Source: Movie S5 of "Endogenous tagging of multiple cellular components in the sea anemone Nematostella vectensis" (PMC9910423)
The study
The authors use CRISPR/Cas9 with short-homology, PCR-made repair donors to insert fluorescent tags into the animal's own genes in Nematostella vectensis. They make lines marking several cell components and film some of the tagged proteins in living embryos and polyps.

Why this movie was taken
It is one of several live recordings of the mNG::sec61b line, in which the green fluorescent protein mNeonGreen is fused to the N-terminal end of Sec61b, chosen as a marker of the endoplasmic reticulum (ER). It shows a living embryo at about the 128-cell stage, with dividing blastomeres (early embryonic cells), at low resolution. There is one greyscale panel; brighter means more mNG::Sec61b signal. No drug or other treatment is mentioned. The printed clock runs from 0 to 577.03 s over 20 frames, so about 30 s apart if evenly spaced. Scale bar 20 µm. The text supplied does not say whether each frame is a single plane or a projection.

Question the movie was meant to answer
Where is the tagged Sec61b in the blastomeres, and does its distribution change or stay the same as the cells go through the cell cycle?

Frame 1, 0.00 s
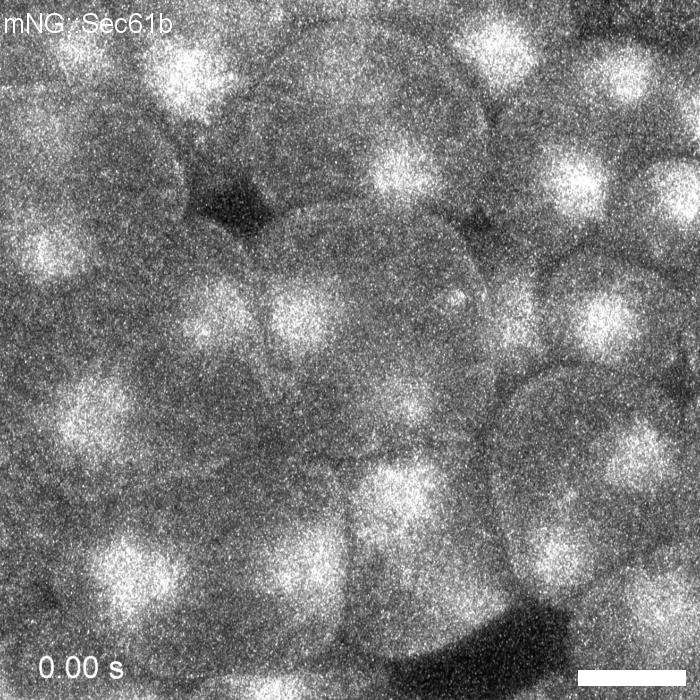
The blastomeres of this roughly 128-cell *Nematostella* embryo are partitioning the egg's cytoplasm through rapid divisions, and each daughter must inherit working endoplasmic reticulum (ER). Sec61b is a small, tail-anchored subunit of the ER translocon, through which new secretory and membrane proteins pass. Because mNeonGreen is fused to its cytosolic N-terminus at the endogenous gene, the signal reports where ER membrane is concentrated. In other animal cells, the ER is continuous with the nuclear envelope in interphase, gathers around the spindle poles in mitosis by associating with astral microtubules, and stays there through anaphase and telophase, so that each daughter receives one pole's share [PMC4554919, PMC6713755]. The movie asks whether tagged Sec61b moves in this way as the cells cycle.

At the start, the ER is strongly polarized inside the cells: dense accumulations, roughly 12–15 µm across, stand out from weaker cytoplasmic signal, which may include yolk autofluorescence. Faint Sec61b rims follow some cell edges, while the gaps between blastomeres are dark. Most accumulations look filled, with no clear dark nucleus inside. Several large blastomeres hold two masses, and about seven such pairs can be picked out, roughly 22–34 µm apart with no border between them. This is what late mitosis should look like, with ER gathered at opposite spindle poles before the cytoplasm is cut. Other cells, mostly smaller and toward the upper right, hold a single mass; they may have divided already or may be seen along the spindle axis. Without a DNA or microtubule marker, the exact stage of each cell is an inference.

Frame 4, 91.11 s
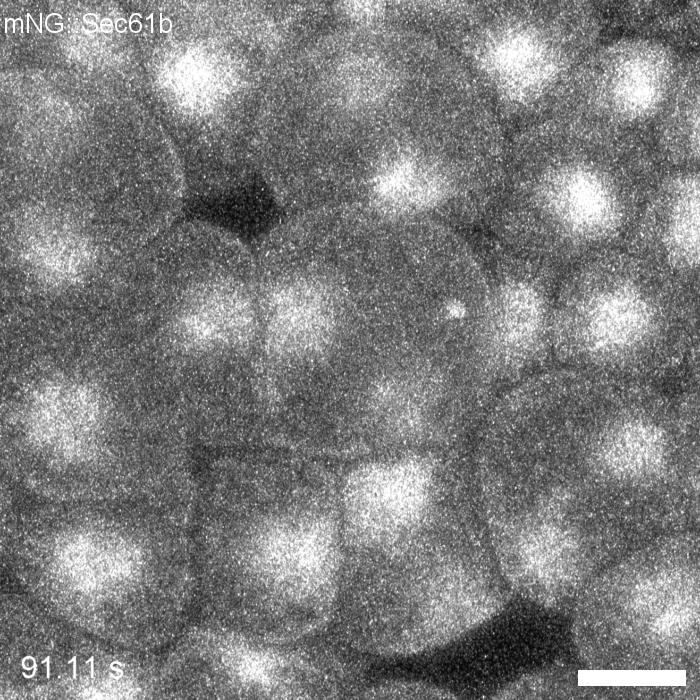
Cytokinesis is probably finishing in one large blastomere, giving each daughter its own share of ER. At the start, two dense Sec61b accumulations sat about 31 µm apart with no clear border between them. By 61 s dark notches indent the cell at both ends of the division plane, and by 91 s a continuous dark cleft runs between the masses, now about 35 µm apart. The furrow therefore enters from both edges in this optical section, and one-sided cutting cannot be claimed for this cell. A border on another side of this cell also sharpens, so cells rounding up or shifting in focus could contribute.

The ER masses stay compact as the cleft forms, which suggests that this membrane is apportioned before the cytoplasm is cut. Spindle or astral microtubules probably hold it in place, although they are unlabelled. The other blastomeres with paired masses still show no complete furrow, including one toward the right whose masses stay about 24 µm apart. They hold the same late-mitotic arrangement, so they are probably close behind in the same division, a stagger of minutes and not a different phase of the cycle.

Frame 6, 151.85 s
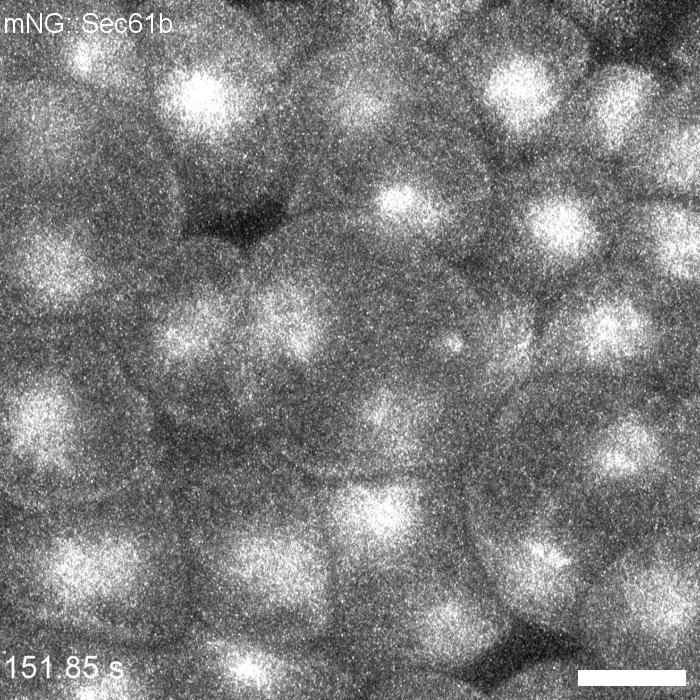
The division wave reaches the next blastomere. Just above the first daughters, a cell whose two ER masses were already more than 30 µm apart is indented at 91 s, and by 121 s a dark cleft lined by a curved, faint Sec61b rim runs between them. Its ER masses stay compact on either side, as in the first cell. By 152 s a large upper blastomere with paired masses is also beginning to be notched between them, while the central cell and the right-hand cell with paired masses remain uncut. Cytokinesis is thus staggered by a minute or two between cells that share the same late-mitotic ER arrangement.

In the daughters of the first division, the ER has begun to change shape. The lower-left one widens by 121 s and by 152 s has two lobes about 10 µm apart, and its sister's mass also loses its single peak and broadens. These cells were separated only about a minute earlier, so ER spreading from the old spindle pole toward the re-forming nucleus is likelier than poles of a new spindle moving apart; without microtubule or DNA markers, I cannot separate these.

Several other masses stay single and dense. They may belong to cells already divided, so they do not by themselves show that the embryo is asynchronous. The gaps between blastomeres narrow, but the cells also drift, so tighter adhesion is not established.

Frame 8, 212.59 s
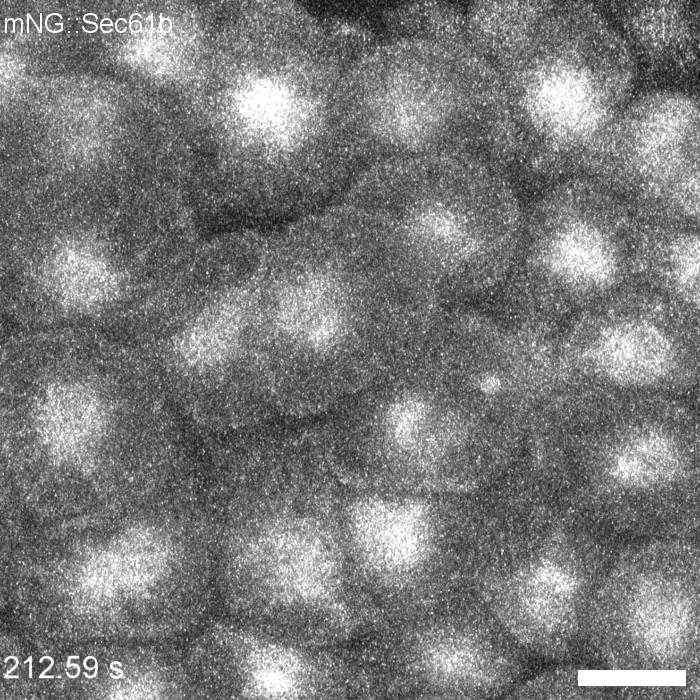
Several blastomeres are now being cut between ER masses that had already separated. The large upper cell divides first: by 182 s a dark, rim-lined border passes between its two masses, about 20 µm apart, and each daughter rounds up with its own ER. In the central large cell, a dark cleft enters from the lower side by 182 s and reaches between its masses by 212 s, while they stay about 25–27 µm apart. The right-hand cell whose pair sat about 24 µm apart at the start is likewise cut from one side, its cleft lying between the masses by 212 s. In these last two cells the opposite side is not yet clearly divided, consistent with one-sided furrowing. In *Nematostella* embryos filmed with an actin probe, cells were fully cleaved within about two minutes of the furrow appearing [PMC4264334], so cuts at this speed are expected.

The central cell's lower ER mass becomes brighter and crescent-shaped, perhaps beginning to gather around chromosomes, although nothing marks them. In the lower-left daughter, the ER remains an elongated band with lobes about 9–10 µm apart, which gives no support to separating spindle poles.

In the lower daughter of the upper division, the ER mass dims and spreads as the cell rounds. Relaxation after the cut is possible, but the upper cells shift more than the lower ones, so the embryo may be rolling and changing the optical section.

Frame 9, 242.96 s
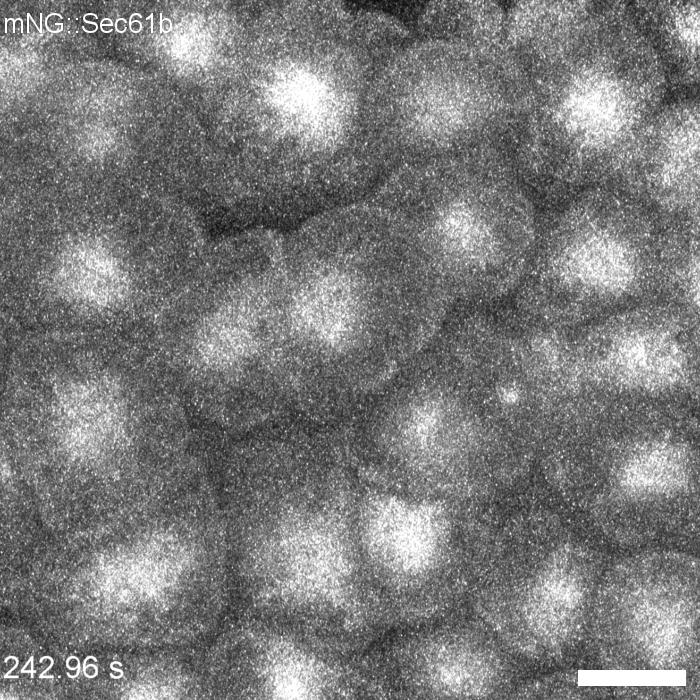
The furrows complete their paths in several blastomeres almost together, while the ER stays on its own side of each cut. In the central blastomere, the dark cleft now runs the whole way between the daughters, and a faint Sec61b-lined margin curves along the upper daughter's side of it. The upper side, unclear at 212 s, is therefore also divided in this optical section, although abscission is not shown. The right-hand blastomere is split across as well, its two ER masses now in separate rounded cells. Below the central cell, the bright ER mass and the fainter one beneath it, which had shared a cell, gain a dark cleft between them. Within about half a minute, three cells thus reach the same point, which argues for loose synchrony with a short stagger.

The central daughters' ER masses remain about 25–28 µm apart, so this ER was already apportioned and is not being pushed farther apart as the cut proceeds. Actomyosin constriction is the likely driver, though nothing here labels it.

The upper-right ER mass beside the central cell changes from a narrow oblique band to a broader, rounder mass, perhaps regathering near a nucleus. In the lower-left cell, the ER band stays elongated without resolving into two poles. The upper cells again shift farther than the lower ones, so embryo rolling may contribute to these shape changes.

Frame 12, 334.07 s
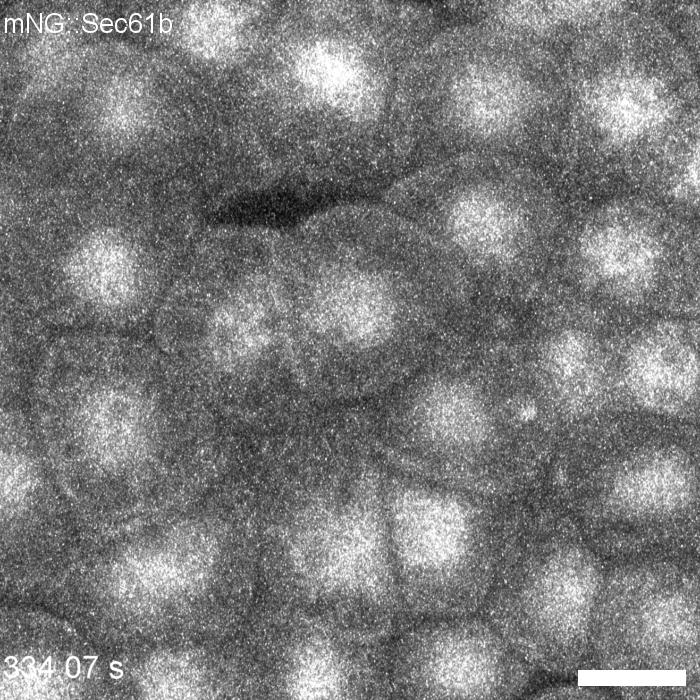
The wave of cytokinesis is ending and the daughters' ER is probably relaxing toward an interphase arrangement. The last paired cell in view, at the upper left, is cut by 273 s, when a dark border passes between its two ER masses. All seven cells that held paired masses at the start have now been divided, the first by 91 s, so this group spreads over about three minutes.

The central daughters' ER masses stay about 25–28 µm apart. The cleft between them loses its sharp edges but can still be partly traced, so the daughters may be pressing together again, or the focus may have shifted; abscission is still not shown. The upper central daughter's ER broadens and rounds, and several masses elsewhere become wider and more even. Membrane spreading from the old spindle poles around re-forming nuclei would do this. Faint pale centres flicker in one or two blastomeres at the far right, but none is yet a steady ring.

Below, two neighbouring blastomeres sharpen the straight border they have had since the start, with ER close against both sides. They are not sisters: each has its own partner across a newer cleft, so this is a flattened contact between daughters of different divisions. The lower-left ER band stays elongated and undivided, further weakening the spindle-pole reading.

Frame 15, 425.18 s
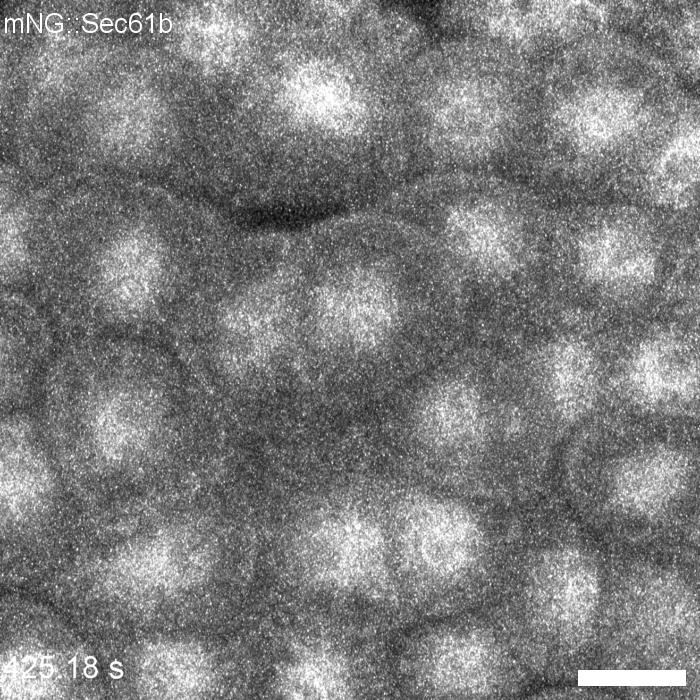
Some blastomeres are probably rebuilding an interphase nuclear envelope, with ER membrane settling around the nucleus. In the lower pair with the straight border, the right-hand blastomere's dense, filled Sec61b mass becomes rounder and paler-centred with a faint rim, while its neighbour stays mostly filled. On the right, one mass shows a clear ring at 395 s that weakens at 425 s, and a blastomere at the far right edge shows a ring around a dark, nucleus-sized centre. These are the first clear nuclear voids here. They appear early in cells that already held single masses at the start and so probably divided first. A single ring that comes and goes could still be the optical section passing through different depths of the ER.

The embryo is now almost still, shifting by well under a micrometre between frames, so rolling in the plane explains little of the change. The straight border in the lower pair fades, probably by leaving the focal plane rather than by the cells fusing. Near the centre, the dark gap shortens and thins as the blastomeres beside it press toward one another, which fits cells flattening together after rounding. The lower-left ER band remains undivided.

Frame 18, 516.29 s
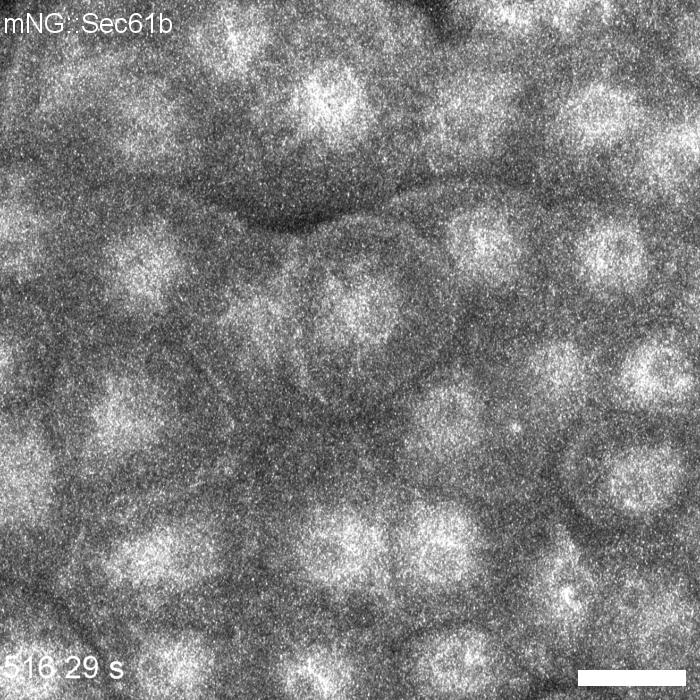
More blastomeres now hold their ER as a shell around a paler centre, probably membrane surrounding an interphase nucleus. On the right, the ring that flickered at 395–425 s is back by 456 s and stays through 516 s, too long for a passing flicker. Its far-right neighbour also has a sharp hollow centre by 516 s. The lower central daughter has become a clear ring by 486 s, about four minutes after its cleft crossed the cell, and both cells of the lower pair are pale-centred. A Z-stack of this same line at the 32-cell stage shows a bright Sec61b rim around round, dark nuclei, which supports reading these shells as nuclear. Since these cells have just divided, a new spindle is much less likely, though no DNA marker excludes it. In *Nematostella* filmed with an actin probe, daughter nuclei were fully visible about eight minutes after cleavage [PMC4264334]. The ring I noted at the far right edge has filled in, so focal depth still affects individual cells.

In the central pair, the upper daughter is now outlined by a nearly complete Sec61b-lined margin, including the side facing its sister. This strengthens the case for cytokinesis being complete in this plane. The lower pair's straight border reappears at 456–486 s before weakening again, supporting a focus change, not fusion. The lower-left ER band remains elongated, without separating into poles.

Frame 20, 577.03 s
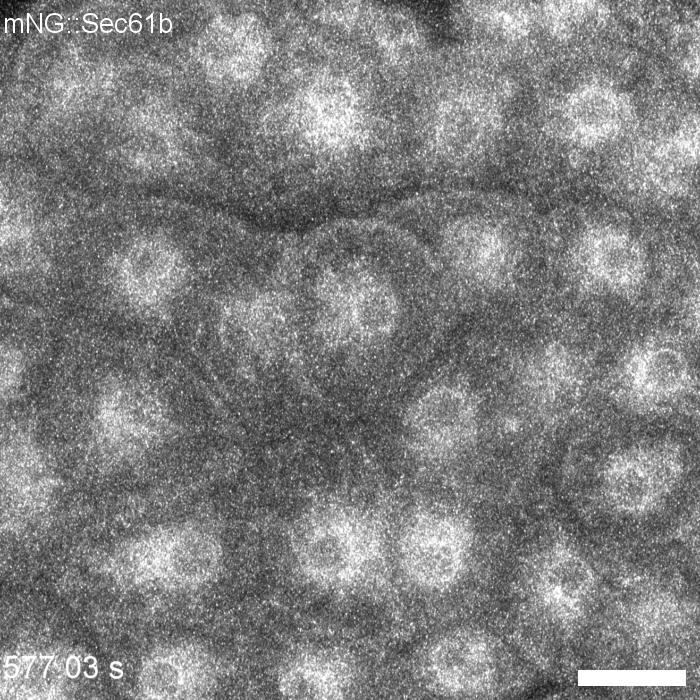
Nuclei are probably re-forming or growing within the ER of many blastomeres, turning filled Sec61b masses into perinuclear shells about 7–10 µm across. Both cells of the lower pair, the two central daughters, the right-hand cells and the left-central mass all show pale centres at 577 s; the lower central daughter's void is among the clearest. The embryo barely moves over this interval, and similar changes occur across separate cells, so a drift in position cannot explain them, though a slow focus change is not excluded and several masses stay filled.

The voids are not placed at random. In the daughters of the divisions seen here, the pale centre sits a few micrometres off the middle of the ER mass, on the side facing the sister cell, with dense ER on the far side. The nine clearest daughters all show this. The lower-left ER band is the plainest case, with a ring about 8 µm across at its sister-facing end. Chromosomes arriving at a pole come to rest on its inner side, so the nucleus should re-form there while the ER cap keeps the place of the old spindle pole. The cap therefore probably marks a centrosome, where microtubules converge, but neither is labelled.

Across the movie, Sec61b stays concentrated in the cell interior with faint rims at cell edges, but its internal arrangement changes, from filled paired masses, through cytokinesis, to shells in many cells. That fits late mitosis giving way to interphase, although exact stages remain unassigned.

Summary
Sec61b is part of the ER's protein-entry channel, so mNG::Sec61b shows how blastomeres share out and reshape ER as they divide. At 0 s, about seven large blastomeres each hold two compact, filled ER masses 22–34 µm apart with no border between them, probably at the spindle poles of late mitosis. Over the next three minutes a wave of cytokinesis passes through these cells. Dark clefts run between the masses by 91 s in the first, by 121 and 182 s in the next two, by about 243 s in the central cell and two more, and by 273 s in the last. The masses are apart before any cleft appears, so the ER is apportioned before the cytoplasm is cut. Masses then broaden, and pale centres appear from about 395 s, early in some cells on the right that held single masses at the start. By 577 s many cells carry ER shells 7–10 µm across, probably around re-formed nuclei. Several masses remain filled. The embryo shifts mainly between 90 and 275 s and is almost still while the shells form, so rolling does not explain them. Abscission is not shown.

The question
The movie answers it largely for one part of the cycle. Tagged Sec61b is concentrated in dense masses inside each blastomere, with weaker cytoplasmic signal and faint rims at some cell edges. This broad location persists, but the internal arrangement changes: paired filled masses at 0 s, separated masses on either side of clefts at 91–273 s, broader masses by 334 s, first clear hollow centres at 395–425 s, and shells in many cells at 577 s. This order fits ER passing from spindle poles to the nuclear envelope, as in other animal cells [PMC4554919, PMC6713755], and the shells appear about three to seven minutes after the clefts, comparable with the eight or so minutes reported for *Nematostella* nuclei to become fully visible [PMC4264334]. Without DNA or microtubule markers, exact stages are inferred. The movie lasts under ten minutes, covers only late mitosis to early interphase, and is noisy.

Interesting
First, the shells are lopsided in a consistent direction: in the nine clearest daughters at 577 s, the pale centre lies toward the sister cell and dense ER lies on the far side. The nucleus probably re-forms on the inner side of the old spindle pole, leaving the ER cap around the centrosome. I am fairly sure of the asymmetry, less sure of its cause. Co-imaging with centrosome and DNA markers, then depolymerizing microtubules after the cut, would test it.

Second, the divisions are staggered by about three minutes but share one phase, and some right-hand cells, already with single masses at 0 s, are among the first to form rings. This could be a mitotic wave across the embryo, or a difference in cell size. My confidence is moderate, because the field is small; whole-embryo imaging with a histone reporter would map the timing.

Third, a bright speck about 3–4 µm across persists from 0 to 577 s, dimming briefly near 425 s. It lies in or over the central cell and later near its lower daughter's ER, going from about 21 to 13 µm away. It could be a granule, midbody remnant or ER cluster. Its persistence is fairly clear, its identity unknown. Z-stacks, untagged controls and midbody or membrane markers would distinguish these.

